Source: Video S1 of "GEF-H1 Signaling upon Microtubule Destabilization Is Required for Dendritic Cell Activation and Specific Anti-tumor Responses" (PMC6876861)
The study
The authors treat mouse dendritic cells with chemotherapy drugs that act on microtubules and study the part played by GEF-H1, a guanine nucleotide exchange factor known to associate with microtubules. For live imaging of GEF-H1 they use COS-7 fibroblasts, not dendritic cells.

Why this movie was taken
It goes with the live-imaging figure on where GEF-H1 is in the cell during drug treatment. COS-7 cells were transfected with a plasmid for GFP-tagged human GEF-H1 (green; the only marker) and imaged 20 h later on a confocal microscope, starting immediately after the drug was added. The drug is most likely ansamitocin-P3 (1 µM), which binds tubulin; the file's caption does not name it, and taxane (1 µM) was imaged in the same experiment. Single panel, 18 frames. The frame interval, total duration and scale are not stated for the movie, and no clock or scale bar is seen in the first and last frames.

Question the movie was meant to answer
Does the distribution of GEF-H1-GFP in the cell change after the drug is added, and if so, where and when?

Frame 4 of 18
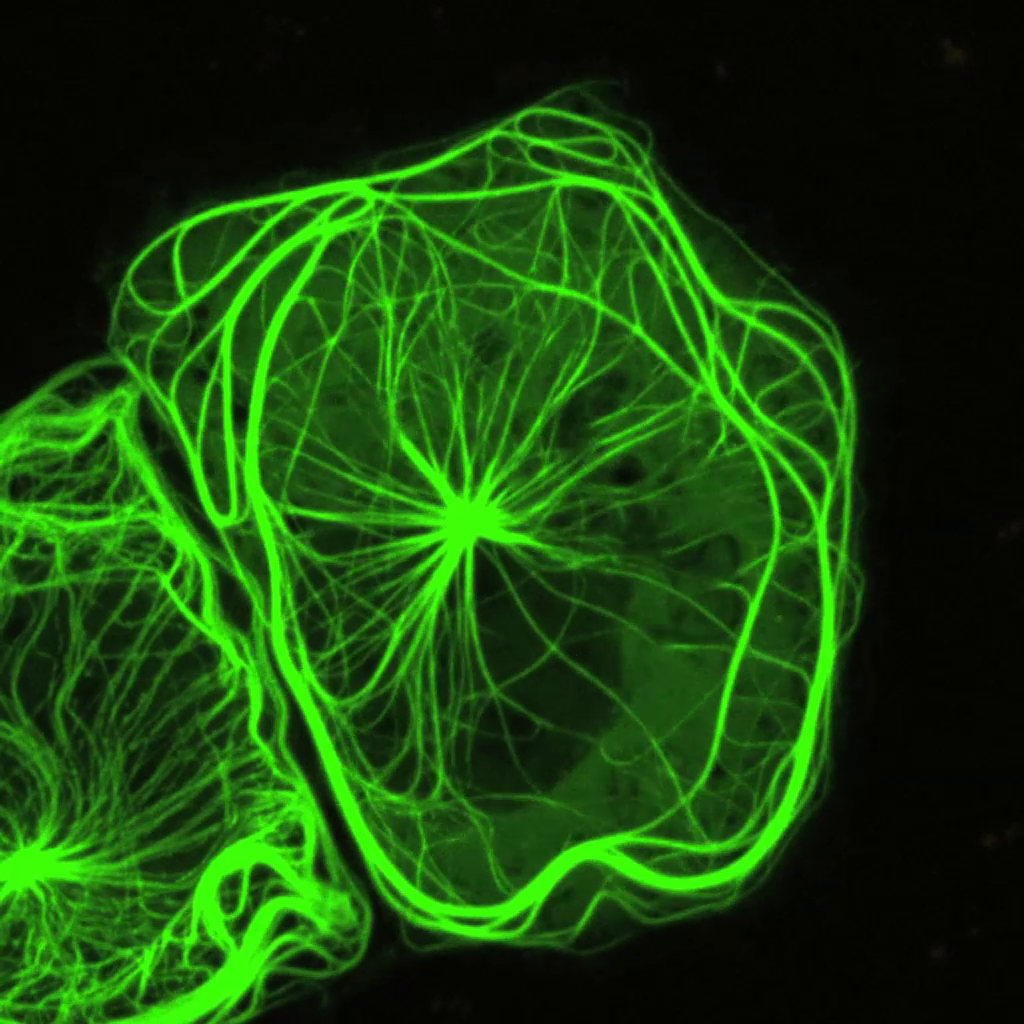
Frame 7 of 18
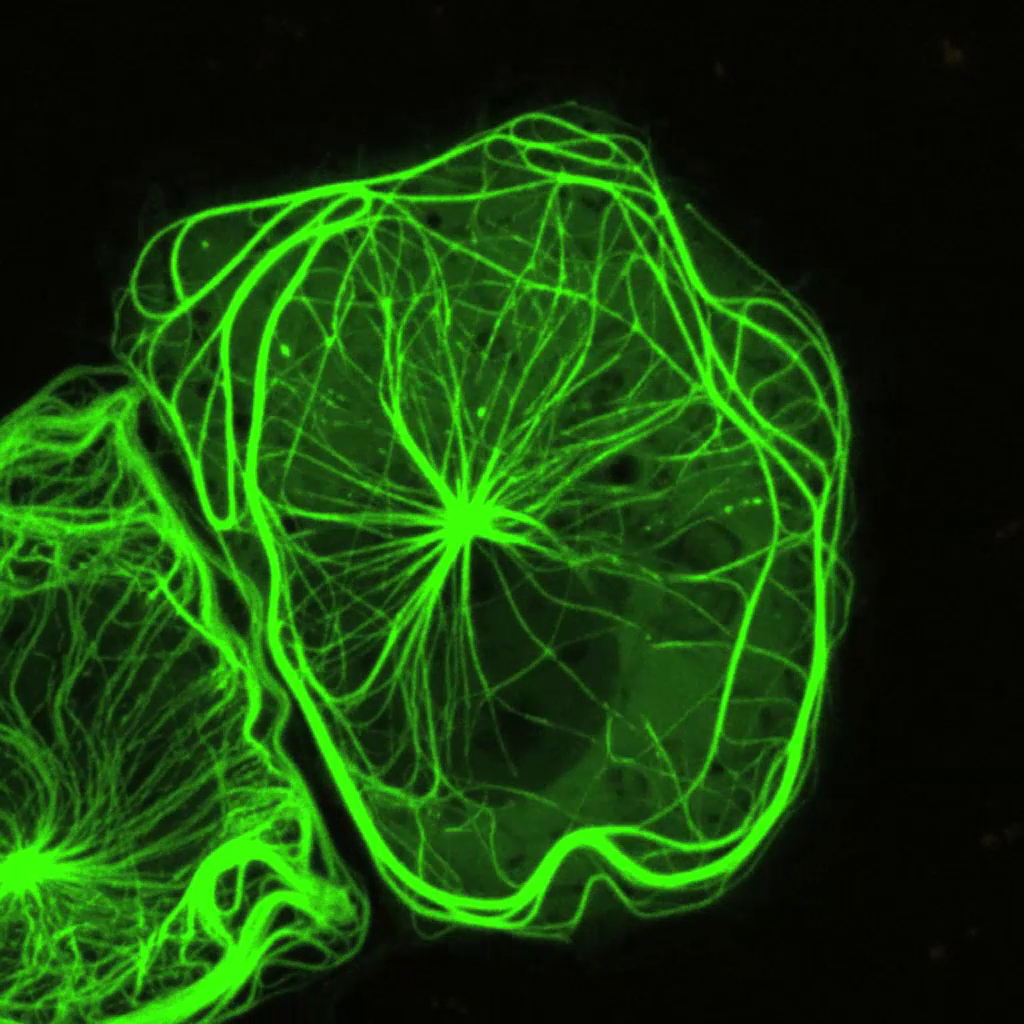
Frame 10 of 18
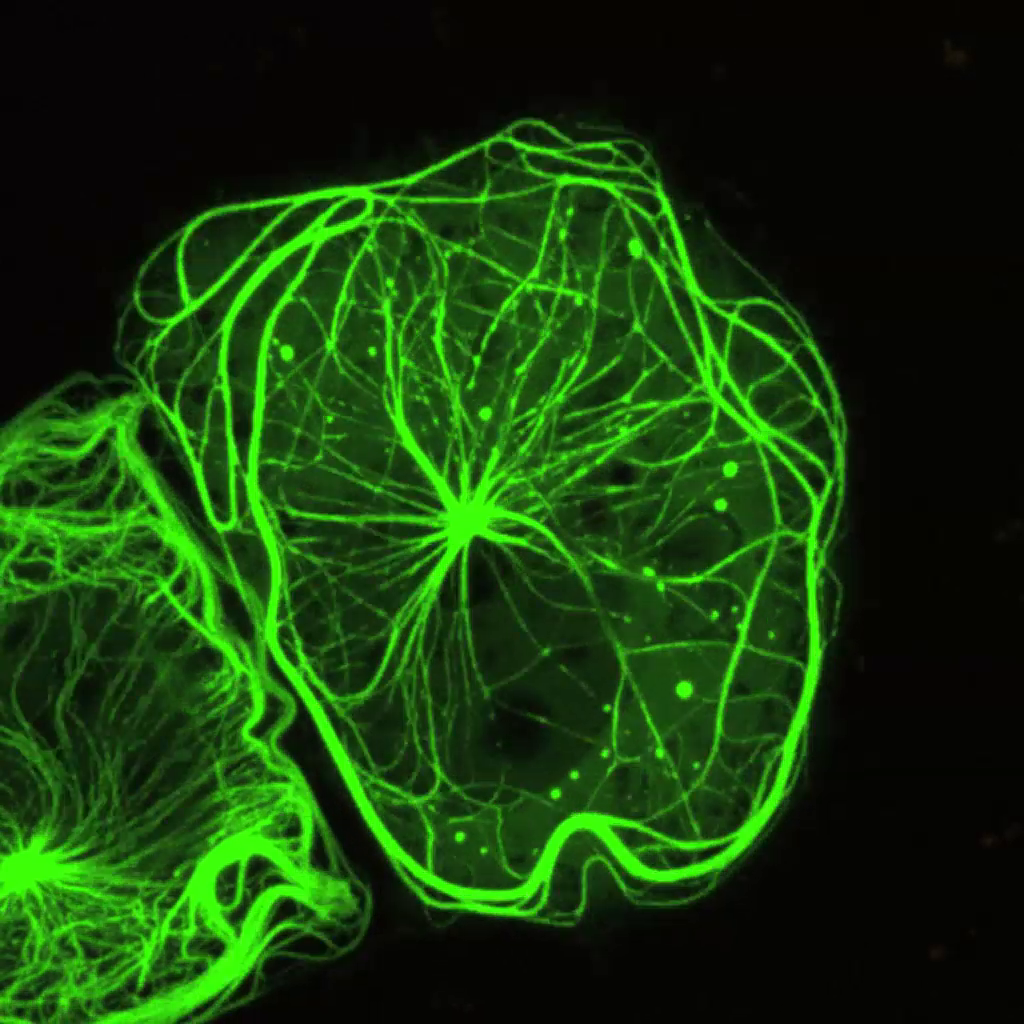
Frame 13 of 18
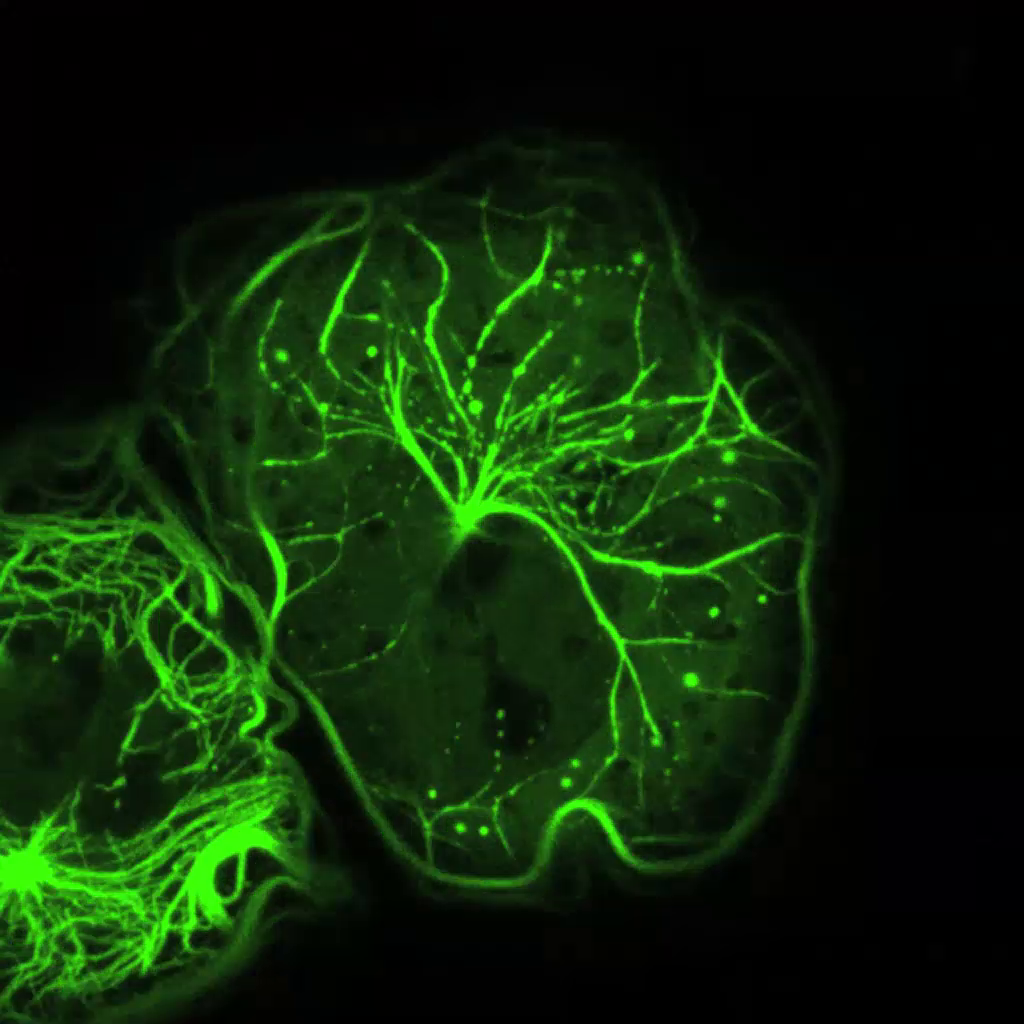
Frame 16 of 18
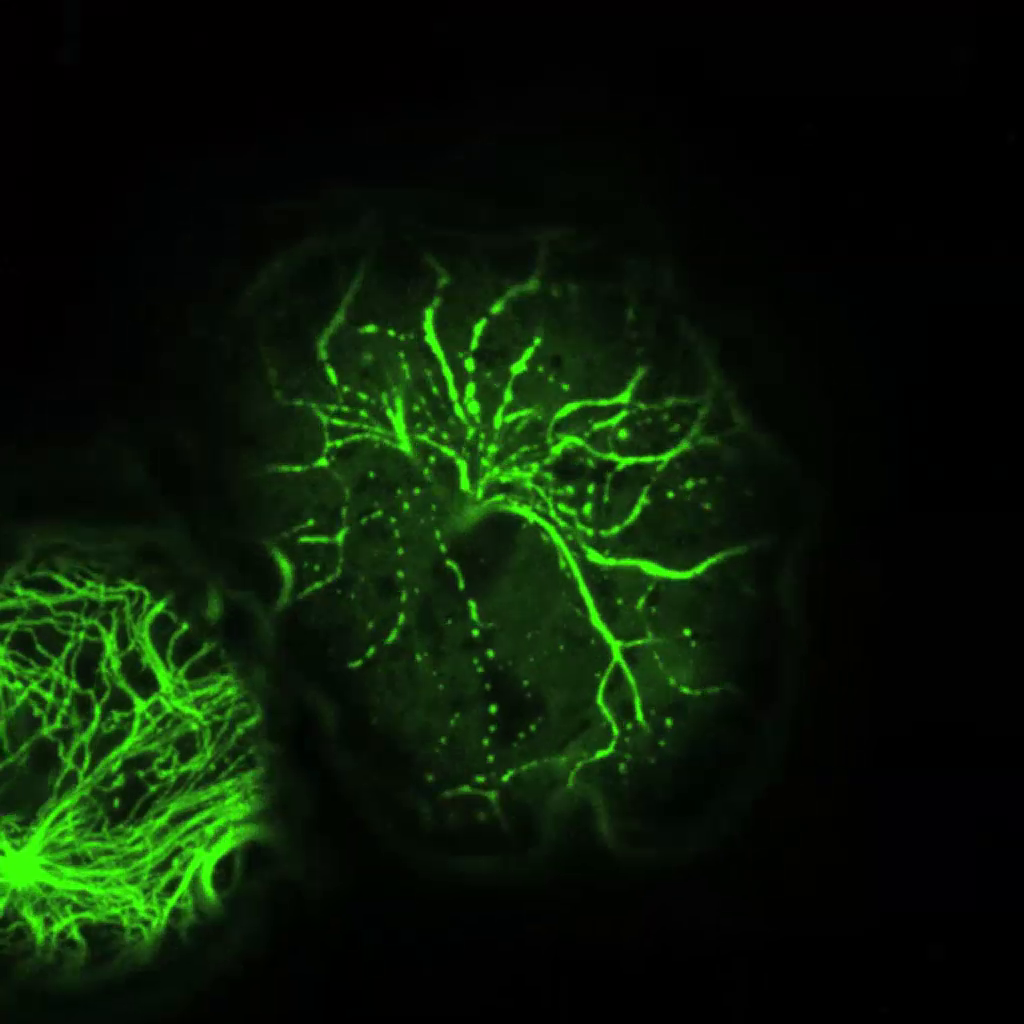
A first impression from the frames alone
Round GEF-H1 bodies grow while staying almost in place. Seen: the largest body beside the nucleus and the pair near the lower margin can be followed over several frames at nearly constant positions, and they are present at frame 10, when the focus is back near its starting level. Inference: growth at a fixed site suggests recruitment from a dispersed pool or from local tracks, with the bodies tethered, rather than dynein-driven collection at the centrosome as in a classical aggresome. This could be a sink that explains why the cytoplasmic haze does not rise as tracks are lost. Overexpression-driven aggregation or GEF-H1 on vesicles remains possible.

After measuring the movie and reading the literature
Released GEF-H1 gathers into growing round bodies
In one cell treated with what is very probably a microtubule-destroying drug, overexpressed fluorescent GEF-H1 forms new, sharp, round bodies that grow over a few frames far from the centrosome, most of them where no bright microtubule track was seen just before; what they are made of is untested.

Untested first: one overexpressing COS-7 cell, one marker, one optical plane. Nothing here can show what the bodies are made of or whether they are liquid.

GEF-H1 sits on microtubules and is usually described as released when they are taken apart. Here part of it takes another form. No isolated round body of at least 60 px is detected in frames 1-6; they begin at frame 7 and reach 15 by frame 11. All 10 bodies followed by hand grew up to frame 12, or 10 for one of them. The one beside the nucleus is absent at frame 7, a sharp spot at frame 8 and a saturated disc at frame 10, then levels off.

Focus does not explain this up to frame 12: radius more than doubles while the edge stays sharp, and a reference cable is equally sharp at frames 7 and 10. From frame 13 the plane has shifted and sizes mean little.

'Almost in place' holds for 4 of 9 bodies followed from frame 9 to 12; 5 moved 15-28 px. The two largest moved most while growing, against nearly still tracks. So tethering is not supported. Lack of collection at the centrosome is.

Where do they start? In 4 of 10 a thickened track piece or a row of dots is visible at the site; in 6 of 10 nothing is, and only 1 of 10 sites had more track signal than 95% of nearby sites. Bead formation on breaking tracks occurs in this cell but is not the general origin of the large bodies. For one body, the faint track in its neighbourhood held roughly a ninth of the signal it later contained, so material came from elsewhere: dispersed protein, out-of-plane tracks or unseen bodies. Haze fell evenly, with no ring of depletion; a sink is possible, not shown. There is one apparent merge with rounding, and intensity fell 12% during it.

I favour condensate-like bodies (about 50%); solid aggregates, membrane compartments and tubulin-containing remnants remain open.

The paper prints the same cell: arrowheads in Fig. 2A point at or beside bodies, labelled only 'GEF-H1 delocalization'. Growth is not described in passages read, and Fig. S2 has no imaging. Its one taxane cell shows none; the neighbour in this movie shows few. The nearest opened case is CLIP-170 patches that persist in nocodazole. What is left as new is GEF-H1, with birth and growth caught as tracks disappear. Endogenous tagging, photobleaching, tubulin and membrane labels and z-stacks would decide.

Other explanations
1. Solid aggregates of overexpressed protein, not collected by dynein: about 20%. For: strong transient expression, levelling off. Against: smooth round outlines, one apparent merge and rounding. Not separable without photobleaching.
2. GEF-H1 on or in vesicles, endolysosomes or autophagosomes: about 14%. For: jumps of A and B, most births off tracks; the source text cites links of GEF-H1 to membrane traffic. Against: look filled (but clipped), and A grows from nothing to about 2.6 µm (inferred scale) in about 3 frames. No marker.
3. GEF-H1 with tubulin (microtubule remnants or tubulin-drug assemblies): about 12%. For: precursor pieces at F and J, dots at B and C. Against: 6 of 10 have no visible precursor. No tubulin label.
4. Focus or cell rounding bringing existing bodies into plane: about 4% for growth up to f12; a real contributor from f13.
5. Dynein-driven aggresome at the centrosome: below 2%; bodies lie about 105-330 px from it, and A and B approach by only 8-15 px.

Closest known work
Nearest opened: PMC8664194. Overexpressed CLIP-170, a microtubule-binding protein, makes cytoplasmic patches with condensate hallmarks (fusion, fast exchange) that persist in nocodazole and may form without microtubules. Same: overexpressed microtubule binder in bodies not needing microtubules. Differs: another protein, patches made by expression, tested by photobleaching. Left as new: GEF-H1, and bodies seen to appear and grow as the network is lost, in one cell.
PMC12661437 (opened): EB1/EB3 phase separation in cells; other protein and trigger.
PMC13751295, PMC11519374, PMC7399486, PMC13559774 (opened by keyword): GEF-H1 release and RhoA activation; no droplets or condensates of GEF-H1 in passages returned.
PMC6959270 (not opened; abstract): TPX2-tubulin co-condensates. PMC8468574 (not opened; abstract): tau droplets in a neuronal line.

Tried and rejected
Seeding by beading of tracks as the general rule: tested at 10 sites, precursor visible in 4, above the 95th percentile of nearby sites in 1; withdrawn as general. Caveat: the percentile test is affected by dense cables nearby. Local haze depletion round A: not seen. First automatic tracker hopped between bodies and onto cables before birth; its values are not used except where hand-seeded tracks agree. J after f11 and B at f13 (aspect ratio 1.53) not used. Box budgets for B/C and D/E include cables and are not used. Display gamma, frame interval and scale are unknown; 0.15 µm/px comes from the figure bar by eye, and no rate in minutes is claimed. The drug is identified from Fig. 2A, not from the movie caption.

